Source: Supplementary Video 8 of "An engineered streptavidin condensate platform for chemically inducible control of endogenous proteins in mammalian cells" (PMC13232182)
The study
The authors build a chemically controlled streptavidin-based tool intended to act on endogenous proteins carrying a short streptavidin-binding peptide (SBP) in cultured mammalian cells.

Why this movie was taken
It tests a two-drug version on cytoplasmic dynein, a minus-end-directed microtubule motor. Human HT-1080 cells have both DYNC1H1 (dynein heavy chain) alleles tagged with SBP-mNeonGreen and are transfected with PB1-FKBP (PB1 is a multimerizing domain; not labelled), streptavidin-mScarlet-FRB and HaloTag-RAB7A. Rapamycin links FKBP to FRB; biotin competes with SBP for streptavidin. Panels: top left, endogenous DYNC1H1 (green); top right, streptavidin-mScarlet-FRB (cyan); bottom left, RAB7A, a late endosome marker (magenta, far-red Halo dye); bottom right, DYNC1H1 and RAB7A merged. Live TIRF imaging, one frame per 30 s, clock printed from -3.0 to 50.0 min. Rapamycin (500 nM) is added at 0 min and biotin (2 mM) at 30 min; on-screen labels show the drugs. Scale bar 10 µm.

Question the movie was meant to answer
Does the distribution of the streptavidin construct, dynein or RAB7A vesicles change after each drug, and if so how, where and how soon?

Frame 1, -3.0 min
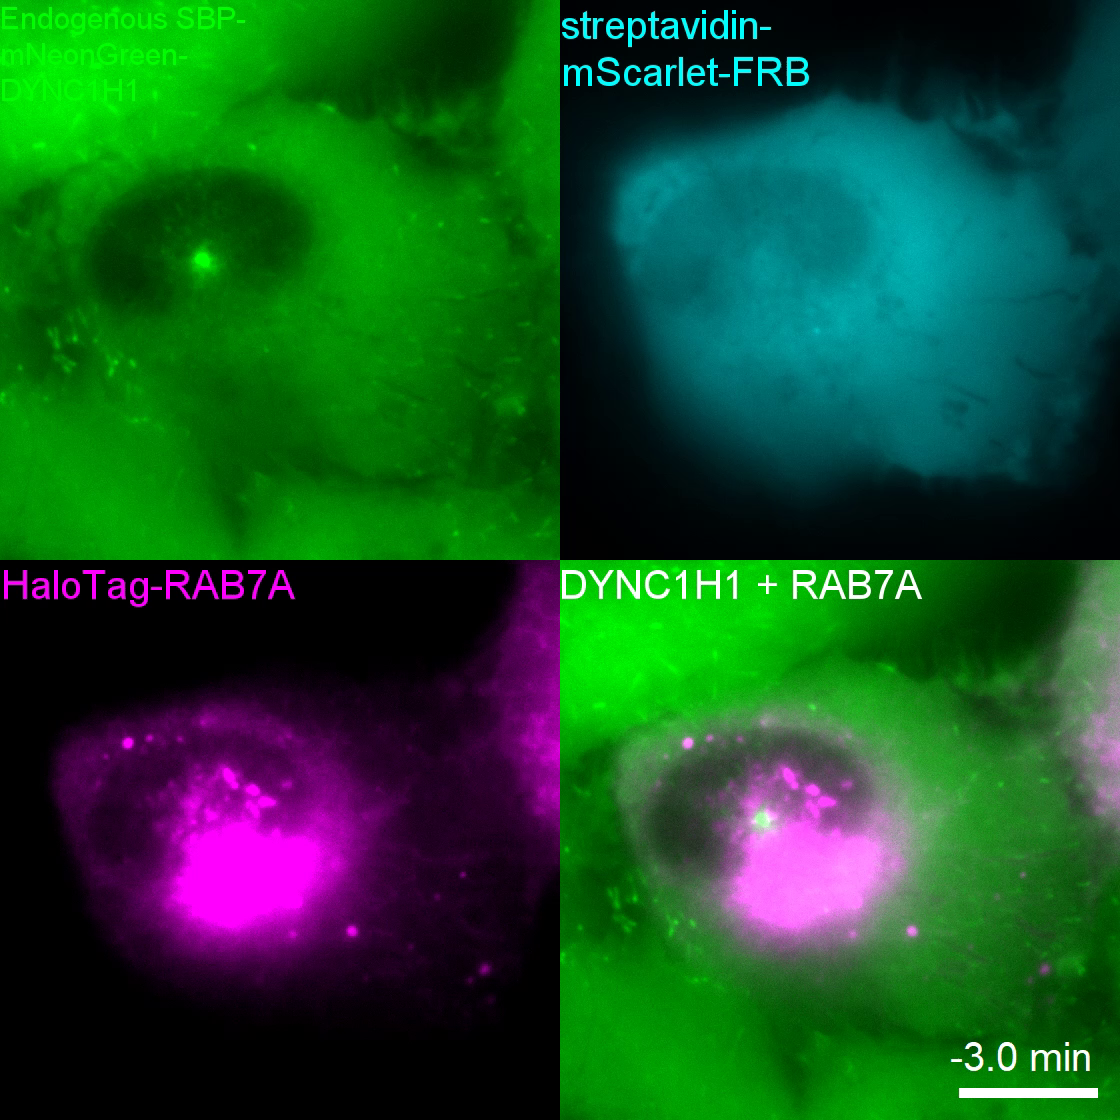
Cytoplasmic dynein carries cargo toward microtubule minus ends, which in interphase cells are mostly gathered near the centrosome. Late endosomes are known to recruit it through RAB7A, RILP and dynactin, while kinesins pull them outward, so RAB7A position reports the balance between these motors. Here streptavidin can bind the SBP on every dynein heavy chain. Rapamycin should join streptavidin-FRB to PB1-FKBP, whose multimerization could gather dynein into clusters and perhaps sequester it; biotin should then free dynein by displacing SBP.

Before either drug, dynein looks normally distributed. Most is diffuse in the cytosol and excluded from the nucleus, with one bright focus, probably the centrosome, over or beside the nucleus. Short peripheral streaks, clearest in and around neighbouring cells, resemble the dynein seen on growing microtubule plus ends in other work. The streptavidin construct is spread through the central cell without obvious clusters, so any binding to dynein has not visibly aggregated it. RAB7A is packed into a juxtanuclear mass beside the dynein focus, with few vesicles outside, as expected when inward transport prevails; the mass is too bright to resolve individual vesicles. Most neighbours carry tagged dynein but little or no streptavidin, making them useful internal controls.

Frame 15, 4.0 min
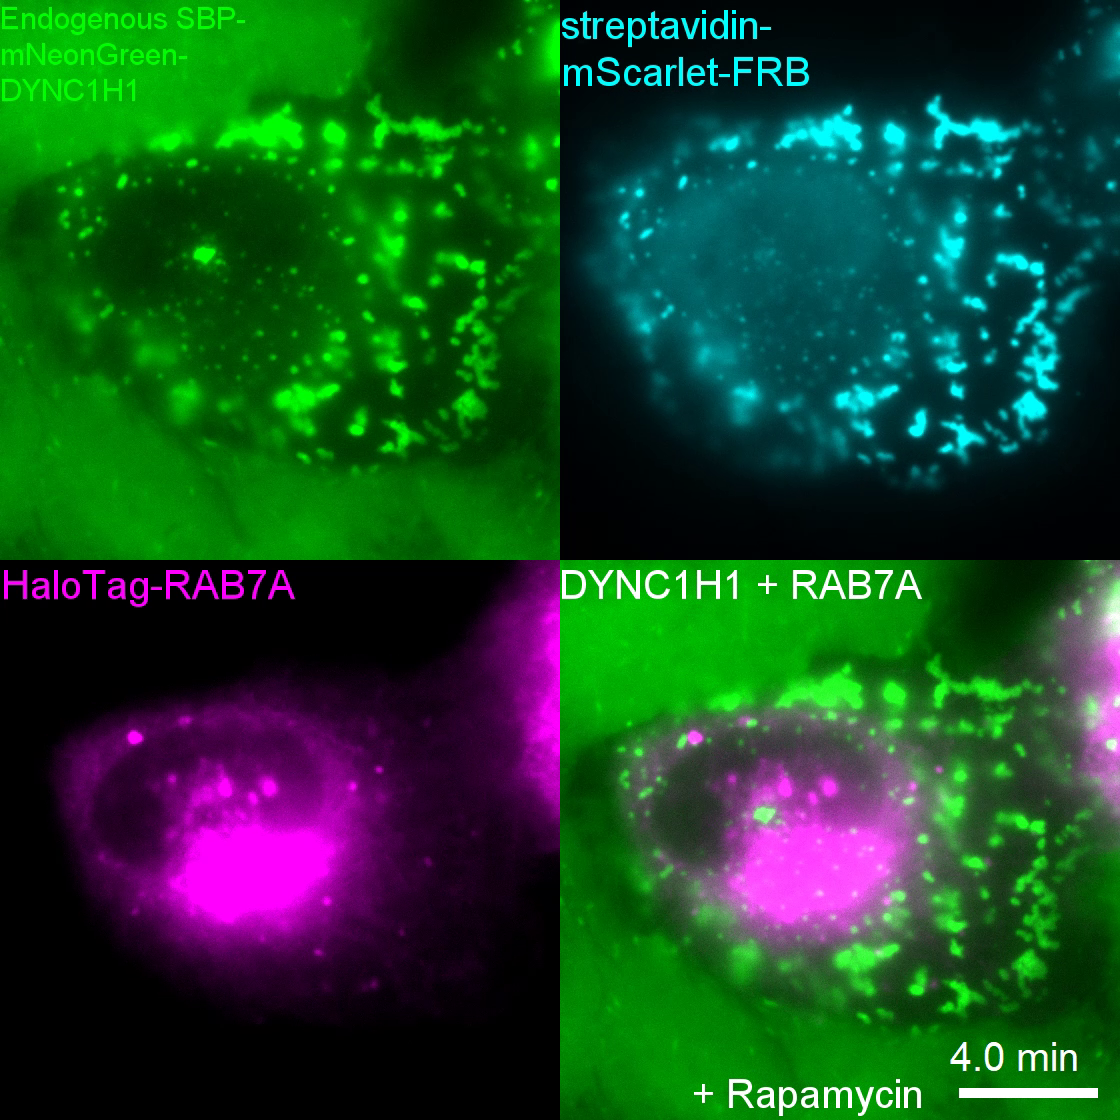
Rapamycin gathers cytosolic dynein into clusters within a minute. Nothing aggregates before the drug, but at 0.5 min fine streptavidin puncta, with weaker dynein, appear in two thin marginal regions, the outer lamella and the protrusions along another edge. By 1.0 min both proteins share clusters through most of the cytoplasm, and by 4 min these have merged into fewer, larger, branched aggregates, with small puncta persisting centrally. The peripheral start may reflect faster drug entry there, or easier detection where the cell is thin.

Tetrameric streptavidin, PB1 multimers and dimeric dynein heavy chains probably crosslink into a network; the irregular shapes suggest that clusters stick without quickly rounding up. Dynein is depleted from the surrounding cytosol, while neighbours with little streptavidin stay diffuse, arguing against a rapamycin effect on dynein alone. The presumed centrosomal focus remains, and streptavidin persists over the nucleus, perhaps a pool PB1-FKBP does not reach.

RAB7A endosomes stay juxtanuclear and mostly separate from the aggregates, so dynein clustering precedes any clear redistribution of cargo.

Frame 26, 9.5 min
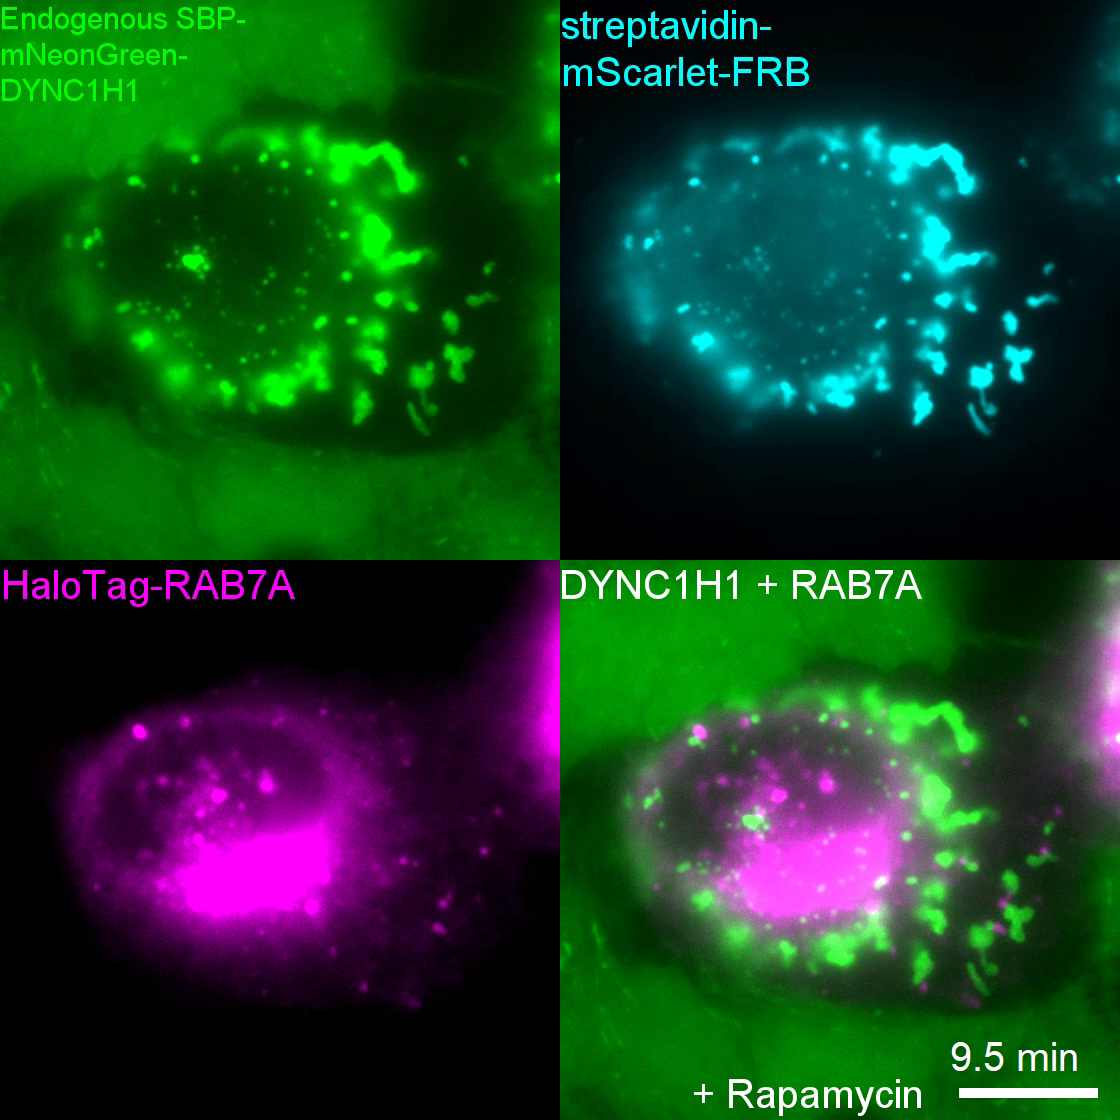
Clustered dynein is drawn inward while late endosomes begin to leak outward. Over 5.5 min, many of the small peripheral aggregates merge and shift about 2-4.5 µm toward the nucleus, leaving fewer, thicker clumps around it and a sparser periphery. The dynein-poor footprint of the cell stays broad, so whole-cell retraction is an unlikely cause. At roughly 0.4-0.8 µm/min, this drift is far slower than typical dynein runs. In this study's companion movie, clusters holding SBP-YFP instead of dynein also converge on the nucleus, though more slowly and in another cell line. Dynein crosslinking is therefore not required; actin flow or cytoplasmic contraction is a likelier driver, to which clustered motors could add. Streptavidin puncta are also clearer around the presumed centrosomal focus, so some clusters may have reached it or formed there.

From about 6-7 min, more individual RAB7A vesicles appear in the outer cytoplasm, mostly separate from the aggregates, although the juxtanuclear mass remains; by 9.5 min there are about 15, against fewer than ten before. Moving opposite to the dynein clusters, they are probably being carried by kinesin as functional dynein becomes scarce. This early, partial dispersal lags dynein clustering by several minutes.

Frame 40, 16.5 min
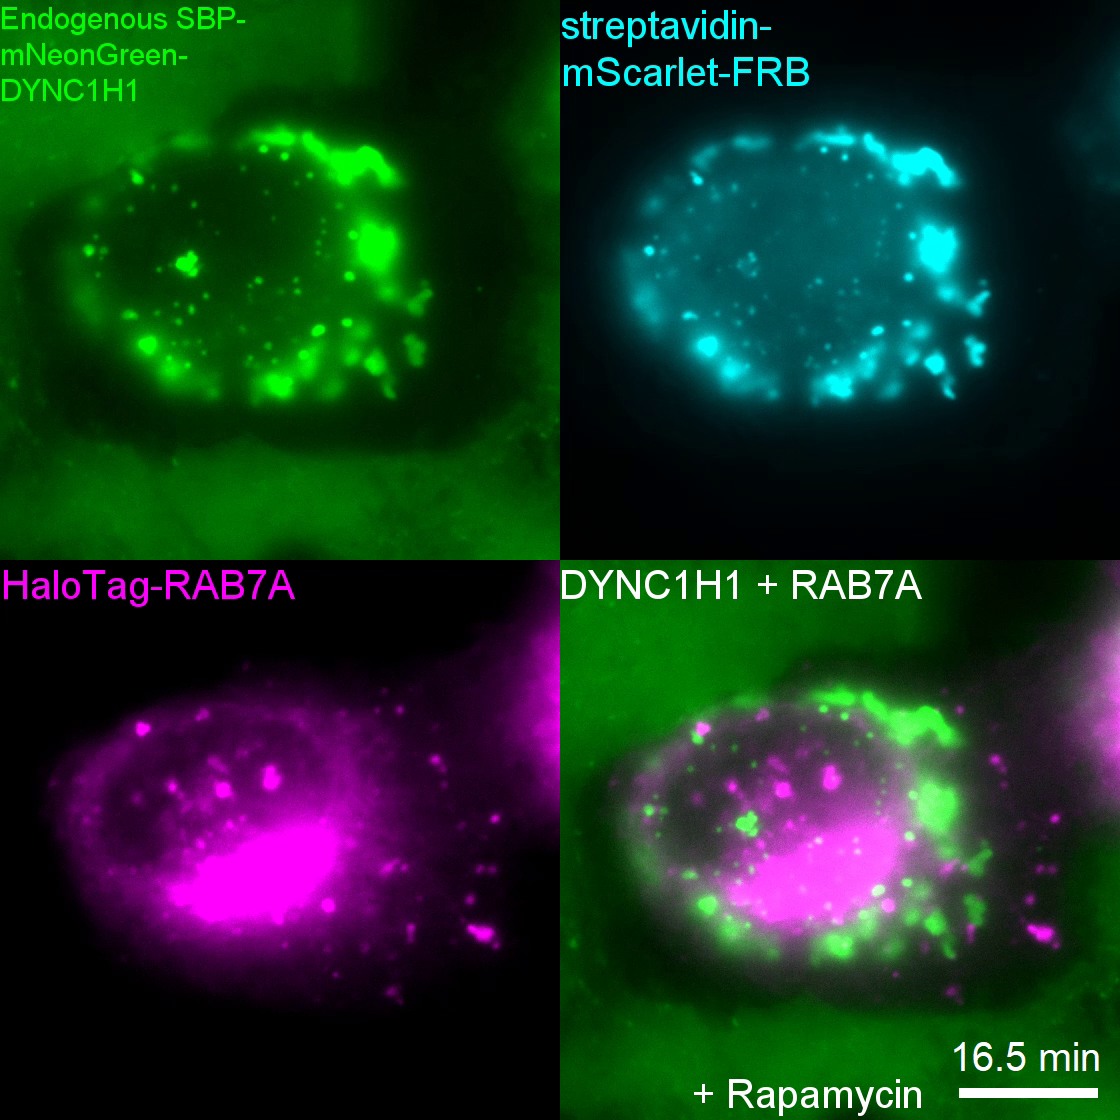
Dynein and its late-endosome cargo are now separating in space. The peripheral dynein-streptavidin aggregates keep moving inward, most of the outer ones by about 2-3 µm in 7 min, somewhat slower than before, and mostly as intact pieces. Those already beside the nucleus barely move, so the inward drift seems to stop at a perinuclear ring. Convergence at this steady pace still fits actin flow or general contraction, although this movie does not report actin.

RAB7A vesicles meanwhile collect farther out, in cytoplasm the aggregates have just vacated, and now number about 25. From 13 min several line up there, and by 14.5 min some form a bright peripheral group. Their persistence in the outer cytoplasm supports the earlier view that the cell has not retracted. Kinesin probably carries them outward, and with little free dynein they are rarely brought back. Most RAB7A nevertheless remains in the juxtanuclear mass, perhaps because those endosomes are tethered or have few active kinesins. The presumed centrosomal dynein focus also persists, so sequestration is not complete everywhere.

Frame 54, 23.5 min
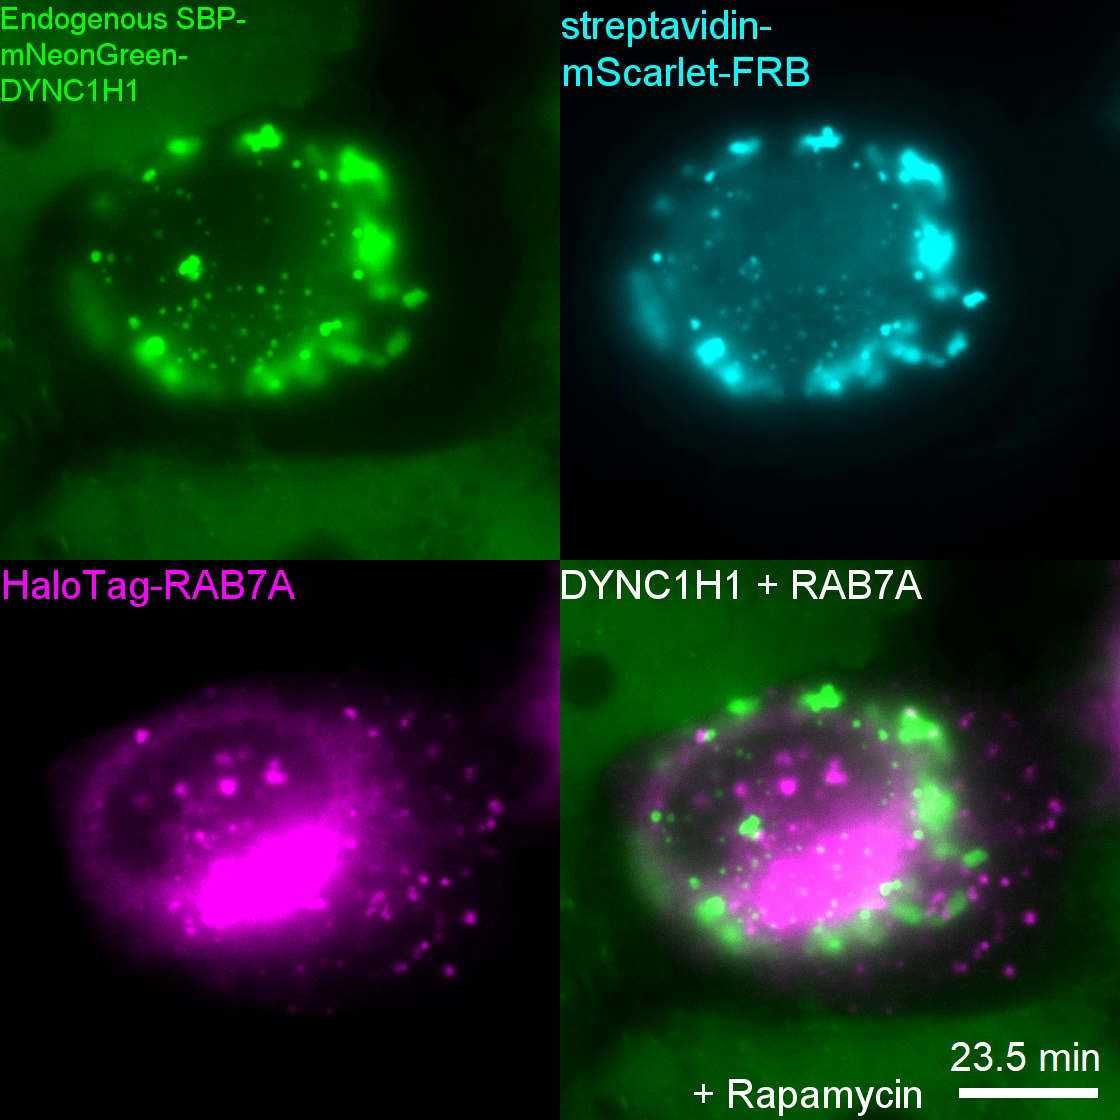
Late-endosome dispersal approaches a plateau as the dynein network nears a stable perinuclear arrangement. About 20-30 separate RAB7A vesicles occupy the cytoplasm between the juxtanuclear mass and the cell edge, little more than at the start of this interval, and they are on average no farther out. One end of the mass has drawn in by about 1 µm, so it may still be supplying a few. The bright peripheral group noted earlier did not last: from about 19-20 min it came apart into smaller vesicles, so it was probably a transient cluster. Outward and inward movements may now nearly balance, or the readily mobilized endosomes may already have left the mass.

The dynein-streptavidin aggregates condense into shorter, more compact clumps, and the outermost move inward only about 1-2 µm in 7 min. Slowing is expected as they reach the crowded perinuclear region or as the network tightens. Small shared puncta also become clearer over the RAB7A mass, either as new clusters or ones brought into TIRF range. Neighbours' dynein stays diffuse. The presumed centrosomal focus persists; shared puncta adjoin it, but its core carries little streptavidin, perhaps because that dynein is less accessible.

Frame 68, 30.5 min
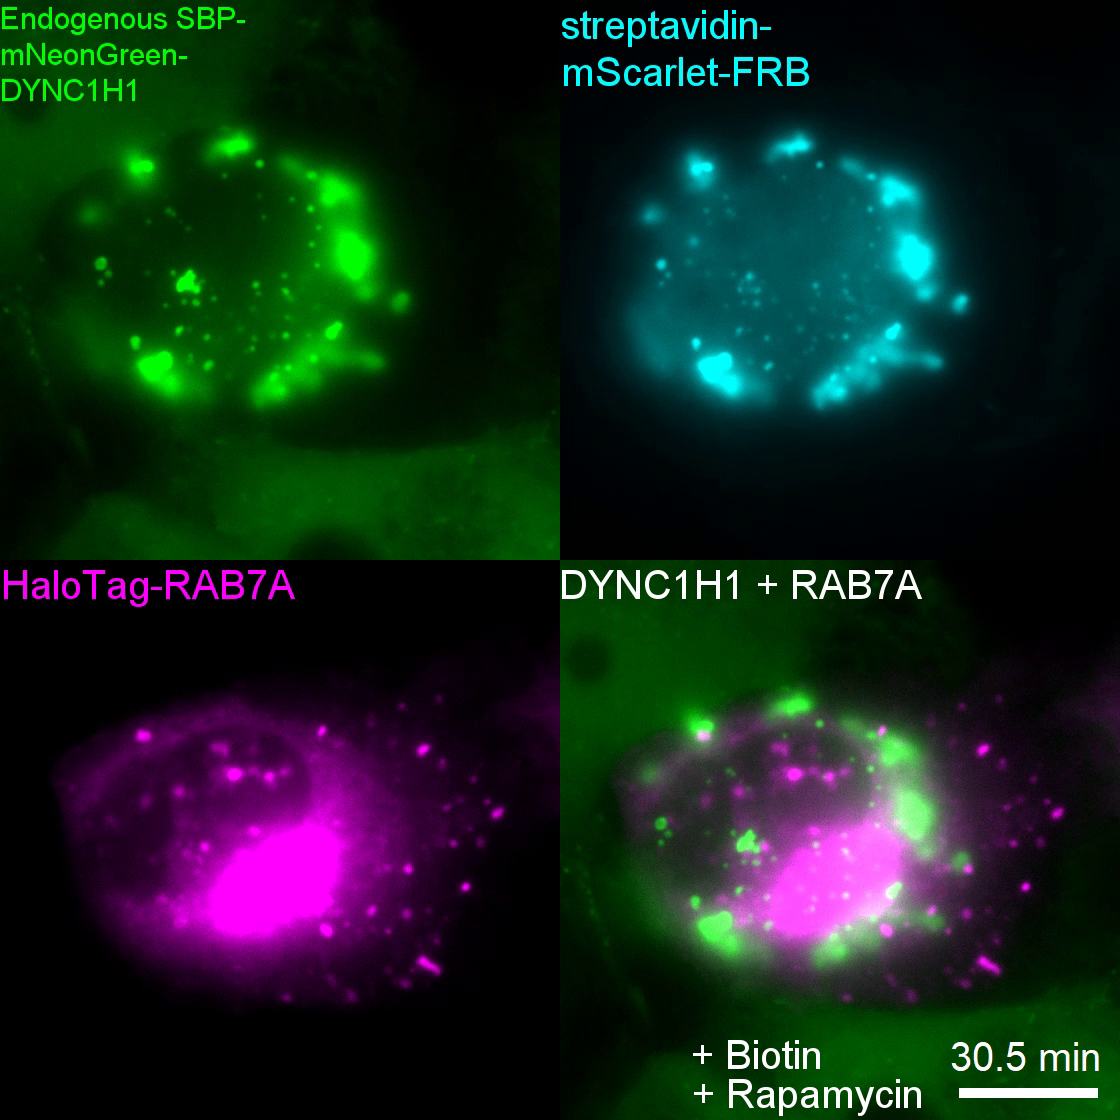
Rapamycin-driven sequestration has nearly reached a steady state, and the first half minute of biotin has not visibly reversed it. Dynein and streptavidin still share compact clumps around the nucleus, and dynein has not refilled the surrounding cytosol. Biotin must enter the cell and occupy streptavidin sites as SBP leaves them, so this delay does not yet show that clustering is irreversible.

Before biotin, aggregates on the side facing the broad cytoplasm moved inward only about 1-2 µm, while some at the opposite edge slid along the ring, suggesting that convergence is giving way to local rearrangement. Late endosomes also hold a plateau: more than 20 RAB7A vesicles remain in the outer cytoplasm, near the juxtanuclear mass as well as farther out. The mass is rounder, its far end having drawn in, but it is not smaller; its apparent shrinkage from 26 to 30 min comes with a dip in all three signals, probably a focus change. With dynein scarce but outward spread stalled, the remaining endosomes are perhaps held in place or the outer ones have reached the ends of their tracks. One outer RAB7A structure is now elongated, either a tubule or several adjoining vesicles.

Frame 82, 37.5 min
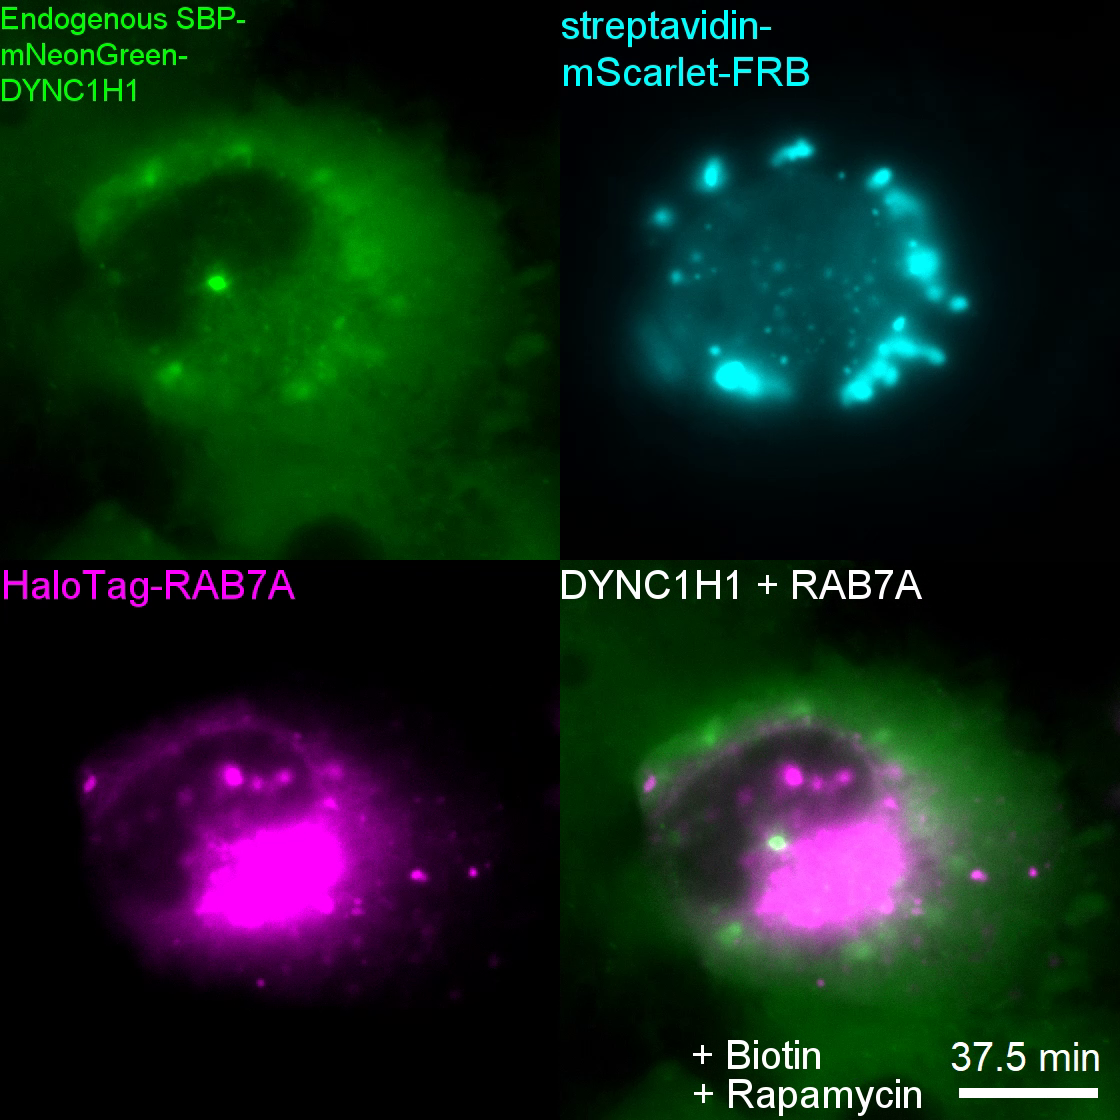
Biotin has freed dynein from the clusters, and late endosomes are leaving the outer cytoplasm. Between 32.0 and 32.5 min dynein abruptly starts to refill the broad cytoplasm, and it levels off by about 34 min, leaving the nucleus dark and only faint remnants at the ring, while the streptavidin aggregates persist almost in place. Biotin therefore breaks the SBP-streptavidin link but not the scaffold, presumably still held by rapamycin and PB1. The delay of about 2 min before release probably reflects biotin entry and SBP unbinding.

Outer RAB7A vesicles remain numerous until 33 min, then thin from 33.5 min, about a minute after dynein release, falling from some 25 to roughly ten, mostly dim, by 37.5 min. This lag fits released dynein re-engaging cargo and outpulling kinesin, although individual return journeys are not resolved and the juxtanuclear mass does not measurably grow. A bright group near the edge of the mass shifts back and forth rather than running straight home.

The presumed centrosomal dynein, formerly an irregular cluster, is now one compact focus. It starts moving toward the RAB7A mass as dynein is released and covers about 2 µm, perhaps pulled by restored dynein, though the nearby cell edge also shifts that way.

